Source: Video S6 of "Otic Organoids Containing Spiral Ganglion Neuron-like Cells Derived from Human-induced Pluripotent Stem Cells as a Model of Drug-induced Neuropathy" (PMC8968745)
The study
The authors grow otic (inner ear) organoids from human induced pluripotent stem cells (line WD39). The organoids carry neurons resembling spiral ganglion neurons on their surface, and the authors use live imaging to follow these neurons when drugs are added.

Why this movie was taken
It belongs to the experiments with cisplatin, a chemotherapy drug. An organoid cultured for more than 45 days was labelled with an AAV5 virus carrying EGFP under the human synapsin-1 promoter, so green marks mainly neurons, both cell bodies and neurites. Videos S5 and S6 are cited together for the untreated and 100 µM cisplatin conditions; the file has no individual caption, and this one is taken to be the cisplatin-treated organoid from file order and the frames. Single panel; each time point is a confocal z-stack converted to one full-focus image. The printed clock runs from 0:00 to 48:00 (hours:minutes) over 49 frames, about 1 h apart. No scale bar is shown.

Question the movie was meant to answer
What happens, if anything, to the shape and green fluorescence of the labelled neurons and their neurites over 48 h with the drug?

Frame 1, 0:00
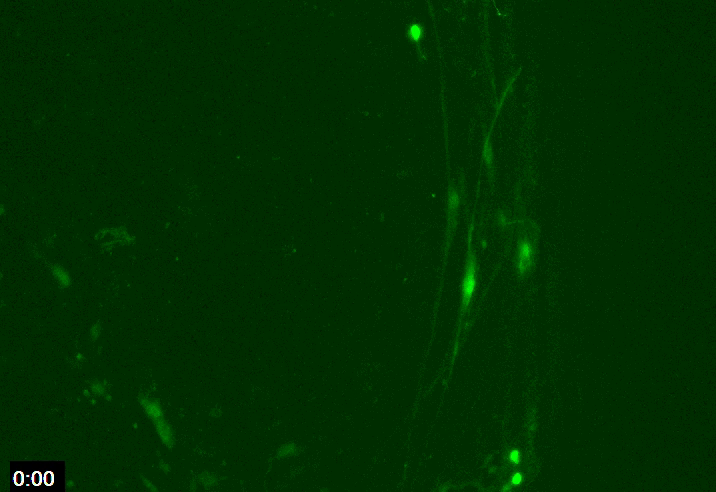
The neurons on this otic organoid begin the recording intact. Several have spindle-shaped cell bodies with a thin process leaving each end, the bipolar form expected of spiral ganglion-like neurons, which in the cochlea link hair cells to the brainstem. Their neurites run roughly parallel along the organoid's margin, probably as a loose bundle, and are continuous rather than beaded. Away from this tract, dimmer cells show few or no clear processes.

EGFP from the synapsin promoter fills the cytoplasm, so it outlines soma and neurite together. Because the protein is stable, a sudden loss from a cell would suggest a leaking membrane more than a silenced promoter, while slow dimming could mean reduced synthesis or bleaching. The uneven brightness now probably reflects differences in viral dose, promoter activity and depth.

Three compact, rounded, very bright cells, one with a short tail, lack visible long neurites. They may already be stressed or dying, or simply be strong expressers; one frame cannot decide.

Cisplatin is known to crosslink DNA and, in other systems, to raise oxidative stress and trigger apoptosis, typically over hours to days. The test is whether these neurites hold, and whether they or the cell bodies fail first.

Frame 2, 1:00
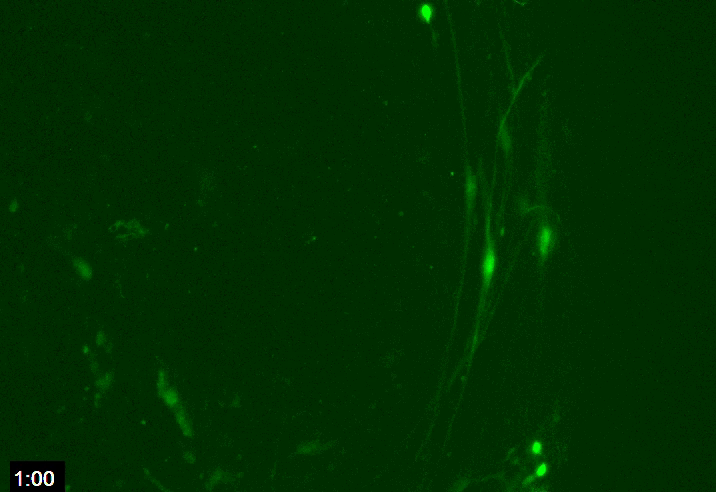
The neurons come through the first hour without visible injury. The brightest bipolar cell keeps its tapered soma and both processes, and the neurites beside it remain continuous, with no new beading or retraction. Cells and neurites shift together, with a slight turn, so the organoid probably settled or rolled in its dish, carrying the neurons with it rather than the neurons migrating. Small differences in displacement between regions could reflect its curved surface or some tissue deformation.

EGFP also stays inside the labelled cells, which argues against rapid membrane rupture. This fits what is known of cisplatin: it must enter cells, exchange its chloride for water and form DNA adducts before damage signalling can commit a cell to apoptosis, usually over many hours. Intact shape therefore does not exclude early molecular damage. The three rounded cells persist and still hold their EGFP, so they have not lysed, though whether they are stressed remains open.

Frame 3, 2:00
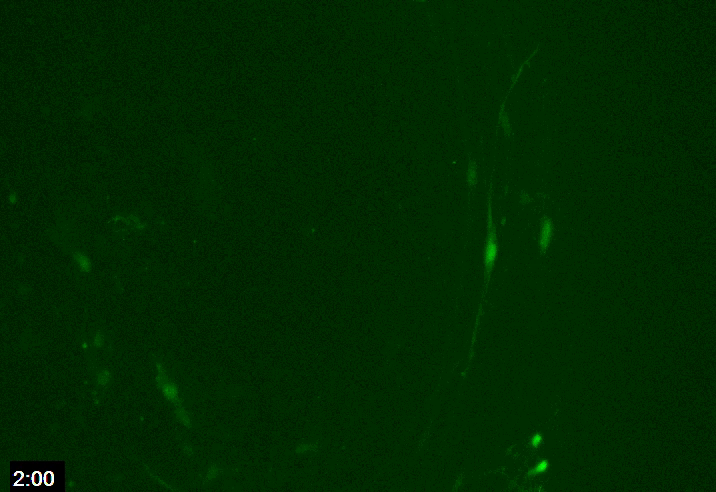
The neurons keep their basic form through the second hour, but their EGFP signal drops across the whole organoid. The brightest bipolar neuron still has its tapered soma and a process at each end, while its thinner neighbours in the tract have faded almost to background. Cells far from the tract dim too. Blocked synthesis is unlikely to act this fast on such a stable protein, and membrane rupture would probably strike cell by cell, so a change in focus, illumination or detection, or bleaching, is the likelier cause.

The thinnest neurites hold the least EGFP and would disappear first, so their loss from view does not establish degeneration. The bright neuron's lower process now seems to stop near a small swelling, but that spot was already there at 1:00, and faint neurite signal persists farther along the tract. Retraction is possible but unproven.

The organoid shifts again, carrying the uppermost rounded cell almost out of view; the other two remain compact and retain EGFP.

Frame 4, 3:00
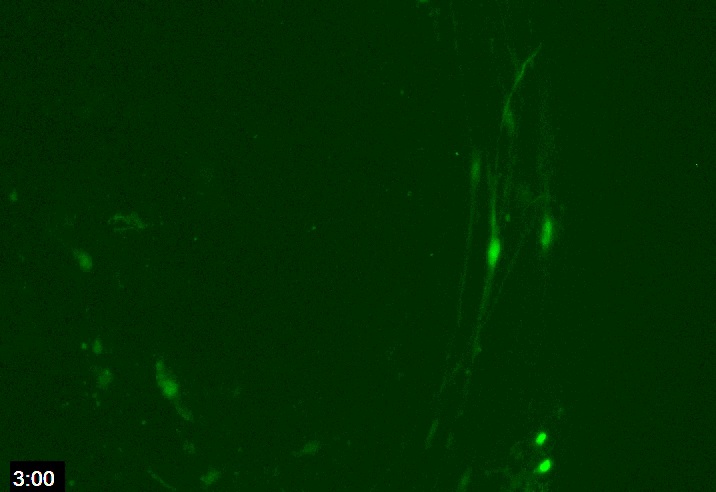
The neurites that seemed lost an hour ago are still there: EGFP reappears in the tract along the same parallel paths, and distant cells brighten too. Neurons could not regrow so many long processes along their old routes in an hour, nor would all of them make that much EGFP at once. The 2:00 dip was therefore mostly a change in focus or detection. Bleaching, suggested then as one cause, is now unlikely, because bleached EGFP does not recover.

The brightest neuron keeps its bipolar form, and faint signal continues beyond the point where its lower process seemed to stop, which weakens the case for retraction. Two small swellings lie along that stretch. They could be ordinary varicosities, spots on crossing neurites or early beading, and only persistence or spread would favour injury.

The two rounded cells still in view remain compact and retain EGFP. At three hours, cisplatin has produced no clear structural damage, although DNA damage could already be building unseen.

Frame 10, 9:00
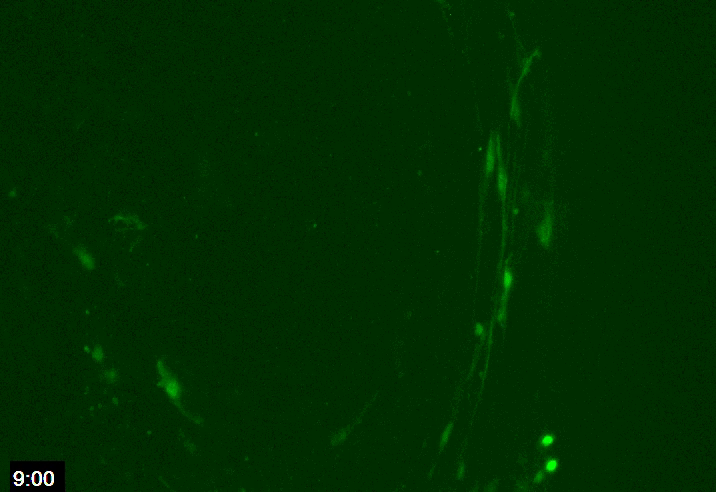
The tract is actively remodelling rather than degenerating under cisplatin. At its centre, the single bright soma of earlier notes elongates by 4:00, resolves into two by 5:00, and the pair then moves steadily apart along the same track. Either two overlapping cells slid past each other or one cell divided. Division would be surprising for a mature neuron but possible in a progenitor-like or glial cell expressing some EGFP. Both bodies stay tapered, which argues against apoptotic fragmentation. The lower soma also approaches the nearly fixed tip of its short process, as in soma translocation.

The neighbouring neuron's long neurite changes too. At 1:00 it ran down the tract about equally bright throughout, but by 5:00 its lower stretch has almost no signal and the visible part ends in a bulb, which then enlarges without withdrawing. Part of the neurite may have been lost, or it dipped out of focus; the bulb could be a paused growth cone, an early injury bulb or a small cell. The outer neuron dims and blurs while its neighbours brighten, so its change is local, from EGFP loss or a shift in depth. Other neurites persist, and the two rounded cells remain bright, so there is no sign of damage across the tract.

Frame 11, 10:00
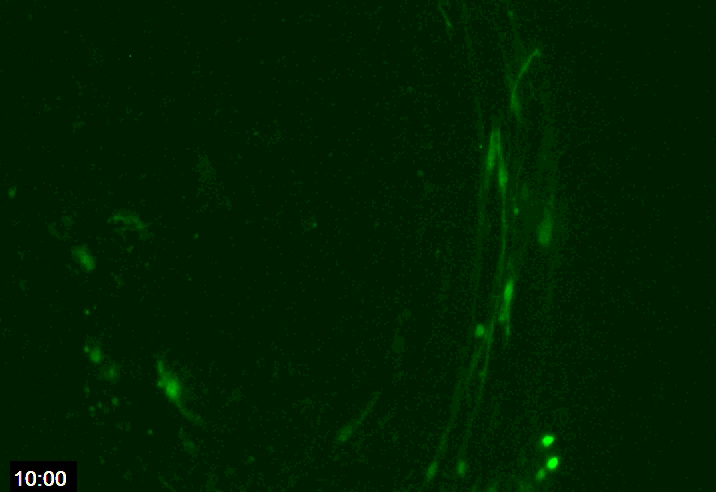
Cells in the tract are still migrating along the neurite bundle ten hours into cisplatin. The lower soma of the separating pair slides about half its length farther from its partner, while the neighbouring bulb, outer neuron and rounded cells barely move, so organoid drift cannot explain it. Its old process tip stays in place, but a finer extension now reaches beyond it, so the leading end looks forked. This adjusts the earlier reading of a short process with a fixed tip.

Farther down the bundle, a spindle-shaped soma appears to travel more than its own length along the path its thin process marked at 9:00, although hourly frames leave its identity slightly uncertain. In other migrating neurons, a leading process explores while microtubule motors and actomyosin move the nucleus after it; a similar mechanism is plausible here, though glia-like cells could also move this way.

The other neurites persist and the bulb does not enlarge further, so there is still no sign of spreading degeneration.

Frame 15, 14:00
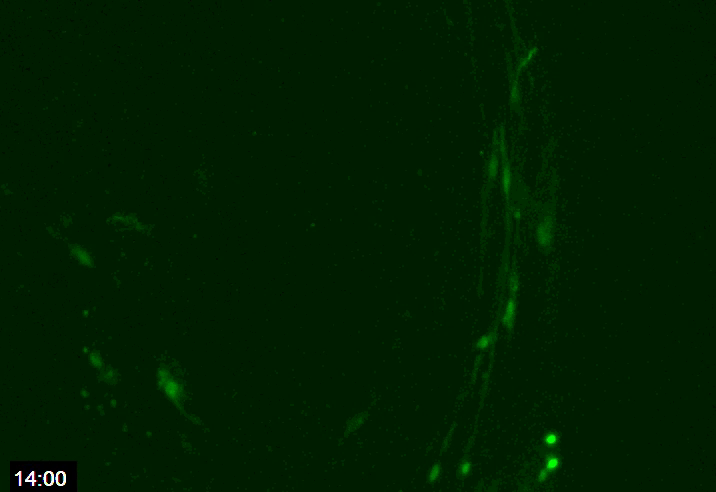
Migration in the tract slows, and the neurites show no clear collapse 14 hours into cisplatin. The lower soma of the separated pair advances into its forked leading end by 11:00, then moves little further, and the fork is replaced by one short tapered tip. The nucleus and cytoplasm probably caught up with the leading process before new outgrowth began, the pause expected of stepwise migration, although drug-induced slowing is possible. By 14:00 a dim swelling lies behind it, perhaps a following cell or material left in the trailing process.

The bulb on the neighbouring neurite becomes more angular and travels most of its own diameter farther than the fixed points near it, so it is mobile. It moves away from the soma above it, the opposite of what retraction toward that soma would give. A small migrating cell or an advancing tip fits better, unless the neurite belongs to a cell lower in the tract.

Thin neurites look patchier at 14:00, but distant cells dim too, so degeneration cannot be inferred. The rounded cells retain EGFP.

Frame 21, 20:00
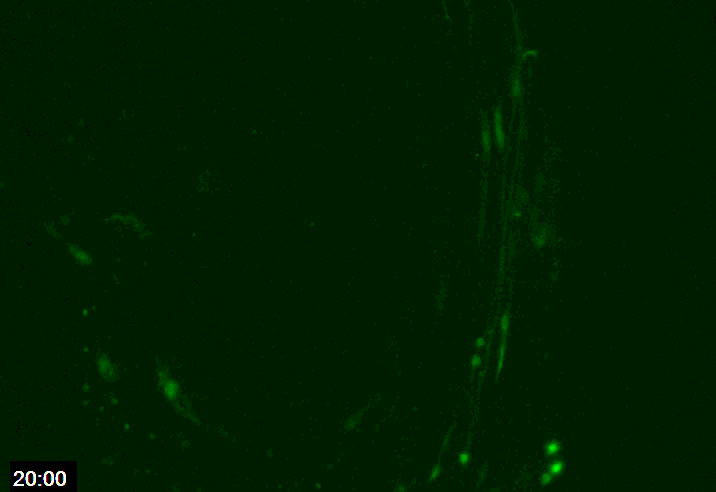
Migration resumes in the tract, while one neighbouring structure breaks into two. After barely moving until 16:00, the upper soma, apparently of the separated pair, slides along the bundle away from its partner and overtakes a slower neighbour while keeping its spindle shape. Its lower partner advances little but sends out a leading process about two soma lengths long, supporting the earlier view of a pause before new outgrowth. These cells probably still organise their cytoskeleton and adhesion at 20 hours despite cisplatin.

The angular bulb elongates at 15:00 and separates by 16:00 into two small, round bodies that then stay put. Division of a small cell is possible, but their shape and stillness also fit fragmentation or focal beading, so this is the first plausible local injury. Retraction of a single bulb now looks less likely.

Thin neurites still trace the bundle despite fluctuating signal. The dim swelling behind the lower soma is lost from view, and the rounded cells retain EGFP.

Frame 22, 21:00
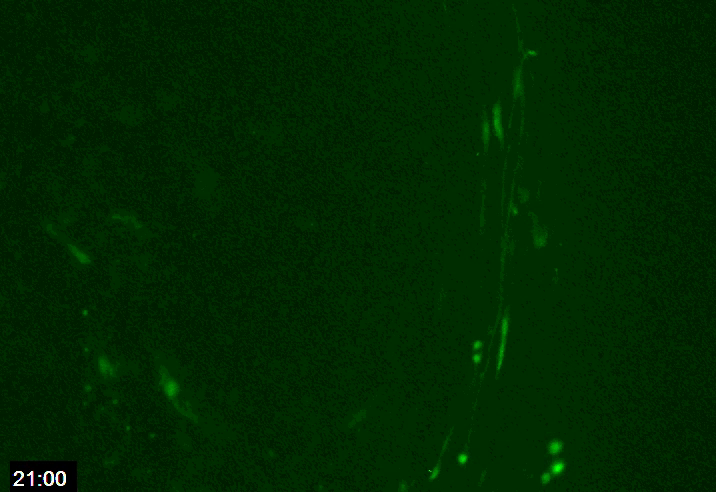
Cells in the tract keep moving at 21 hours of cisplatin, and the lower migrating cell changes shape. An hour ago it had a distinct soma with a thin leading process. EGFP now fills the process almost evenly, making one long spindle, while the tip hardly moves. Its soma is probably squeezing forward into the process, the step expected after outgrowth, though sharper focus could add to the effect. The upper soma and its slower neighbour both advance a little along the bundle while nearby landmarks hold still.

The two small round bodies close about a third of the gap between them, so the earlier note that they stay put no longer holds. Beads on one neurite could be drawn together if it shortens, but small cells could also move this way, so local injury remains unproven.

Thin neurites look more continuous, but background rises too, so this suggests better detection rather than regrowth and gives no sign of spreading degeneration.

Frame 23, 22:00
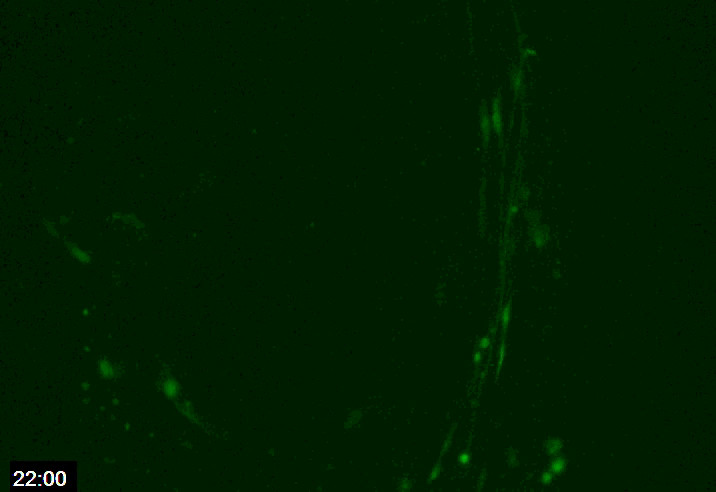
The lower migrating cell's cytoplasm is redistributing into two parts. The even spindle of 21:00 now has two tapered, EGFP-rich swellings joined by a faint, thin stretch, while its tip stays in place. The earlier reading that the soma was squeezing forward is therefore incomplete: much of the cell body may still lie at the rear. In migrating cortical neurons, a cytoplasmic swelling forms in the leading process before the nucleus follows, but close to the soma [PMC5532600]. Here it sits well forward, nearer the tip, so the match is only partial. Division or two overlapping cells separating is also possible, since elongation followed by splitting preceded the pair seen at 5:00. Separate movement of the halves would favour two cells.

The upper of the two small round bodies shifts sideways toward the bundle, and their gap no longer closes. This weakens the idea of beads pulled together along one shortening neurite and makes small motile cells somewhat likelier.

The upper pair creeps on, and thin neurites remain traceable. One rounded cell dims and blurs, but slight defocus could explain that, so widespread cisplatin injury is still not evident.

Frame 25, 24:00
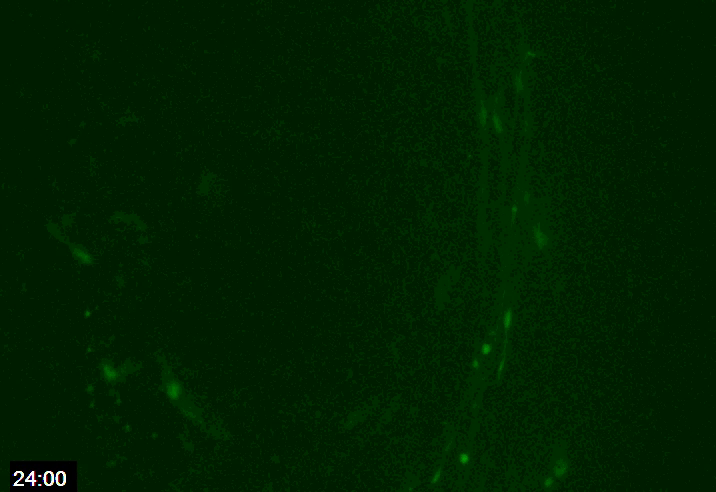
Migration in the tract becomes uneven, and the lower cell's cytoplasm continues to split toward its two ends. Its rear swelling shortens but hardly advances, while the front swelling narrows and slides toward a nearly fixed tip, stretching the thin link between them. The persistent link fits one cell with its soma behind and cytoplasm shifting far along its leading process, although two tethered cells remain possible. In the upper pair, the leading soma stalls and shortens by 24:00; its slight backward slip is little more than the surrounding tissue's shift. Its slower neighbour keeps climbing and draws ahead of it, so motility is not failing across the tract. The stall could be a pause between steps or an early local effect of cisplatin.

The two small round bodies shift down the bundle side by side without closing their gap, and the lower one shrinks and dims while its partner stays bright, so local fragmentation becomes somewhat more plausible again.

The rounded cluster beside the bundle also dims, while a round cell near the bundle's lower end keeps its EGFP. Gradual leakage or a depth shift could explain this. Neurites remain traceable, but raised background hides fine beading.

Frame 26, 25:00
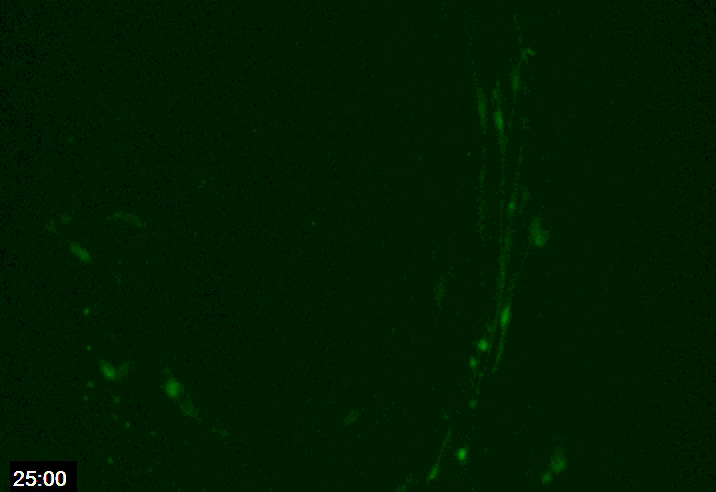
The lower migrating cell now looks more like one cell than two. Its front swelling has spread out, and EGFP fills a smooth, tapering process from the rear soma to the tip, while soma and tip shift only as much as their surroundings. A mobile cytoplasmic dilation could flatten back into its leading process this way; two tethered cells would more likely stay distinct, though sharper focus could hide a boundary. The nucleus, if it lies in the rear swelling, has not yet followed, so the cell has probably paused.

The lower of the two small round bodies brightens again and keeps its spacing from its partner, so its earlier shrinkage was not progressive and the case for fragmentation weakens.

In the upper pair, one soma lengthens along the bundle but neither clearly migrates. Neurites stand out as background falls, showing that the tract persists at 25 hours of cisplatin; their dotted appearance at this faint signal is not reliable evidence of beading.

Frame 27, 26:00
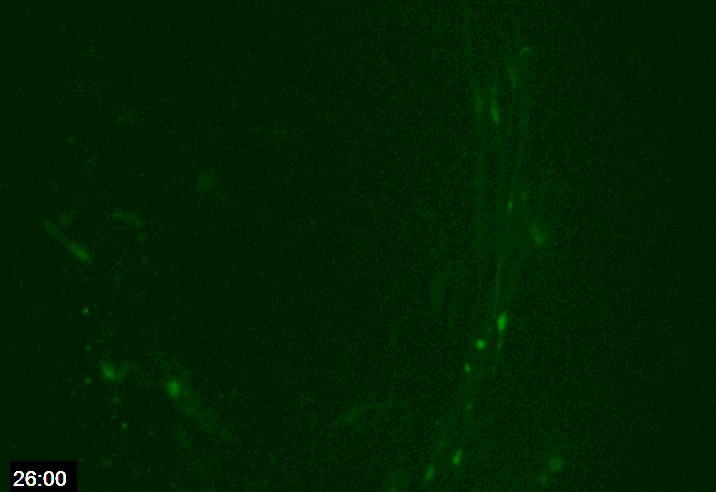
The lower migrating cell's soma has probably resumed a small advance 26 hours into cisplatin. Its compact body moves about a third of its length toward a process tip that stays in place, somewhat farther than nearby structures shift. In the leading process, the smooth taper of 25:00 gives way to a small swelling just ahead of the soma, with only faint signal beyond, so the cytoplasm is again unevenly distributed. This fits a single cell whose soma follows its process in small steps. The upper soma also edges along the bundle, the opposite way.

The two small round bodies move apart by about a third more than their earlier spacing, mainly because the lower one shifts down the bundle. Bodies below it shift the same way by less, so tissue stretch may explain part of this. The separation argues against beads drawn together along a shortening neurite.

Thin neurites blend into a raised haze that also outlines dim distant cells, so their fading does not show loss.

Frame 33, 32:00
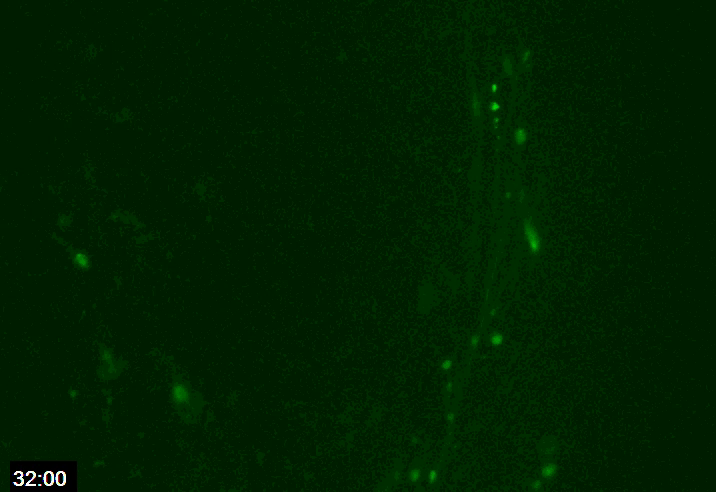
Several labelled cells now begin to break down in a pattern resembling apoptosis, 27 to 29 hours into cisplatin. The lower cell loses its leading process and draws into a bright oval at 27:00, turns lobed at 28:00 and is a ball with small beads beside it at 29:00; the thin process above it fades afterward. The upper migrating soma stays spindle-shaped and advances until 28:00, contracts into a bright ball with a separate fragment at 29:00, and trails a row of small round bodies from 30:00. Away from the tract, an elongated cell also draws into a compact body.

Caspase-driven actomyosin contraction probably rounds and fragments these cells, concentrating EGFP as they shrink. In human otic neuronal spheroids, 48 h of cisplatin raises cleaved caspase-3 [PMC12866767]. EGFP retained in the upper cell's fragments suggests sealed apoptotic bodies rather than early lysis. The lower cell's compact shape at 26:00 may therefore have been early contraction as much as a migratory step.

Damage is uneven: beside the bundle, an elongated cell keeps its shape and brightens, and a round body appears at 29:00 and enlarges to 32:00. The rounded cluster lower on that side brightens from 31:00 too, so part of this may be a change in depth. Some neurites remain faintly traceable.

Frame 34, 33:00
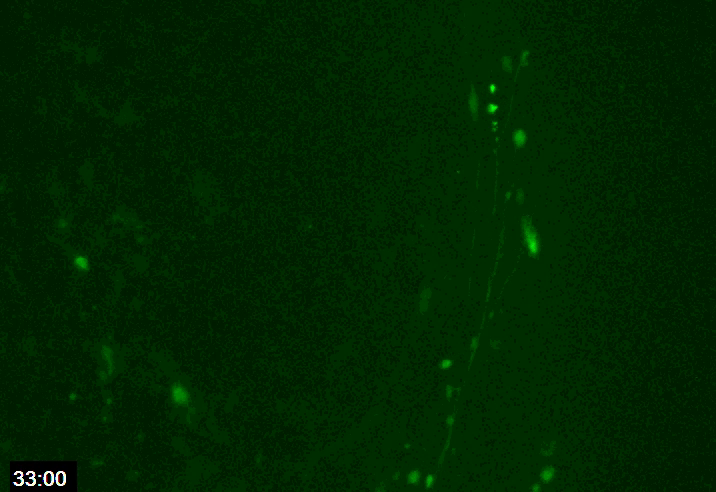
One dying cell has now probably lost membrane integrity. A round body low in the bundle, the remnant of the lower migrating cell, had already lost about half its brightness by 32:00 and is now a faint smudge, while its immediate neighbours keep their EGFP and thin neurites come into sharper view. Defocus is therefore a poor explanation. A single-cell loss over about two hours fits secondary necrosis, when an apoptotic cell that is not cleared becomes leaky and its soluble EGFP escapes; detachment or engulfment by an unlabelled cell is also possible.

The upper cell's fragments stay bright and in place, so they still seem sealed. Small beads continue below them into a thin, dotted process, suggesting that its neurite may be fragmenting too, although weak signal could exaggerate the dots.

Other neurites still run long distances, including one below the elongated surviving cell, so some fading noted at 32:00 reflected detection rather than loss. Damage remains selective 33 hours into cisplatin.

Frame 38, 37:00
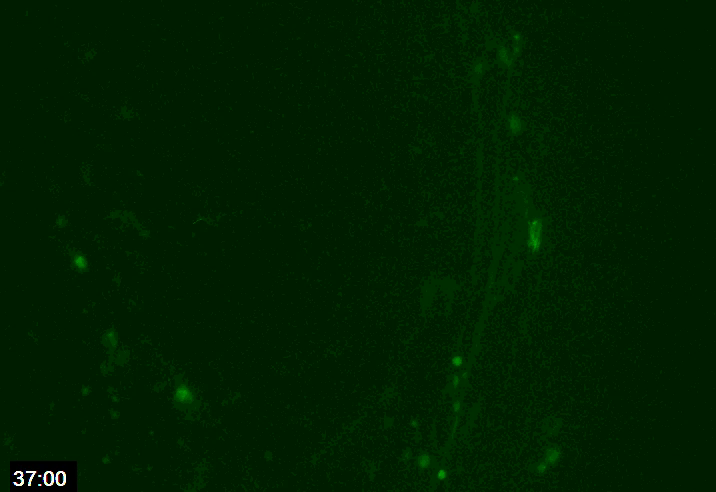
The upper cell's apoptotic remains disappear as a group between 33:00 and 34:00, while neighbouring somata keep their EGFP, so the sealed state inferred earlier did not last. Separate fragments would not necessarily leak in step, making detachment of the whole cluster or engulfment by an unlabelled cell as plausible as secondary necrosis. The neurite stretch lower down, which seemed to be fragmenting, stays faintly traceable to 36:00.

The neighbouring spindle cell keeps migrating up the bundle, outpacing the shift of the round cell beside it and becoming a teardrop with a trailing process by 36:00. Some cells evidently still run their motility machinery. The bright elongated survivor, however, narrows at its upper end to a thin process by 35:00–36:00, then has a short, blocky soma by 37:00, perhaps early contraction or retraction under cisplatin.

At 37:00 signal and background drop everywhere and neurites blur into broad bands, so defocus or reduced detection precludes calling this neurite loss.

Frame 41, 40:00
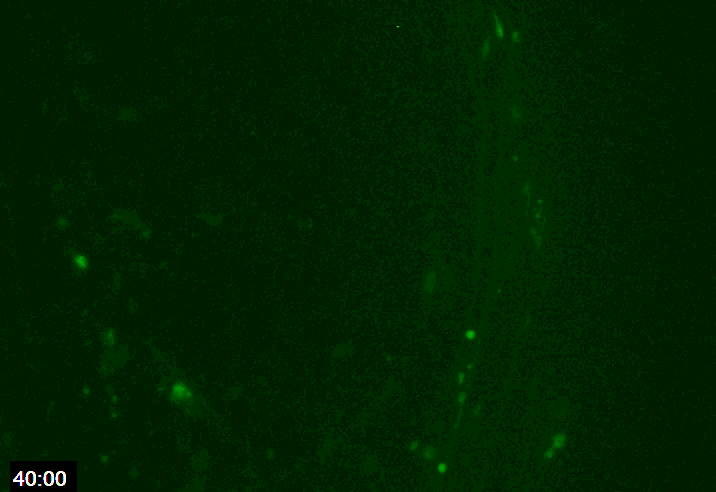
The elongated cell beside the bundle, the survivor of the earlier wave of death, now breaks down, so its short, blocky shape at 37:00 was probably early apoptotic contraction. It narrows by 38:00, turns dim and granular at 39:00, and only a string of small, weakly fluorescent beads is left at 40:00. The round cell just above it shrinks and fades to a faint patch over the same hours. A round body in the bundle stays bright, so defocus alone is unlikely. The elongated cell probably fragments while leaking EGFP, somewhat more gradually than the round body lost at 33:00.

Other labelled cells still move. The spindle cell climbing the bundle reaches its upper end by 38:00, then slows sharply. Beside it, another cell stretches into a thin spindle and advances farther between 39:00 and 40:00. Lower down, the round body slid about two diameters away from the beads below it by 38:00, then stopped; it could be motile or pulled by neurite tension.

Neurites are faintly traceable to 39:00, then sink into haze, so their loss is unproven. Of the two brightest rounded cells beside the bundle's lower end, one persists after dimming and recovering, so depth explained much of its fading; the other is not visible now.

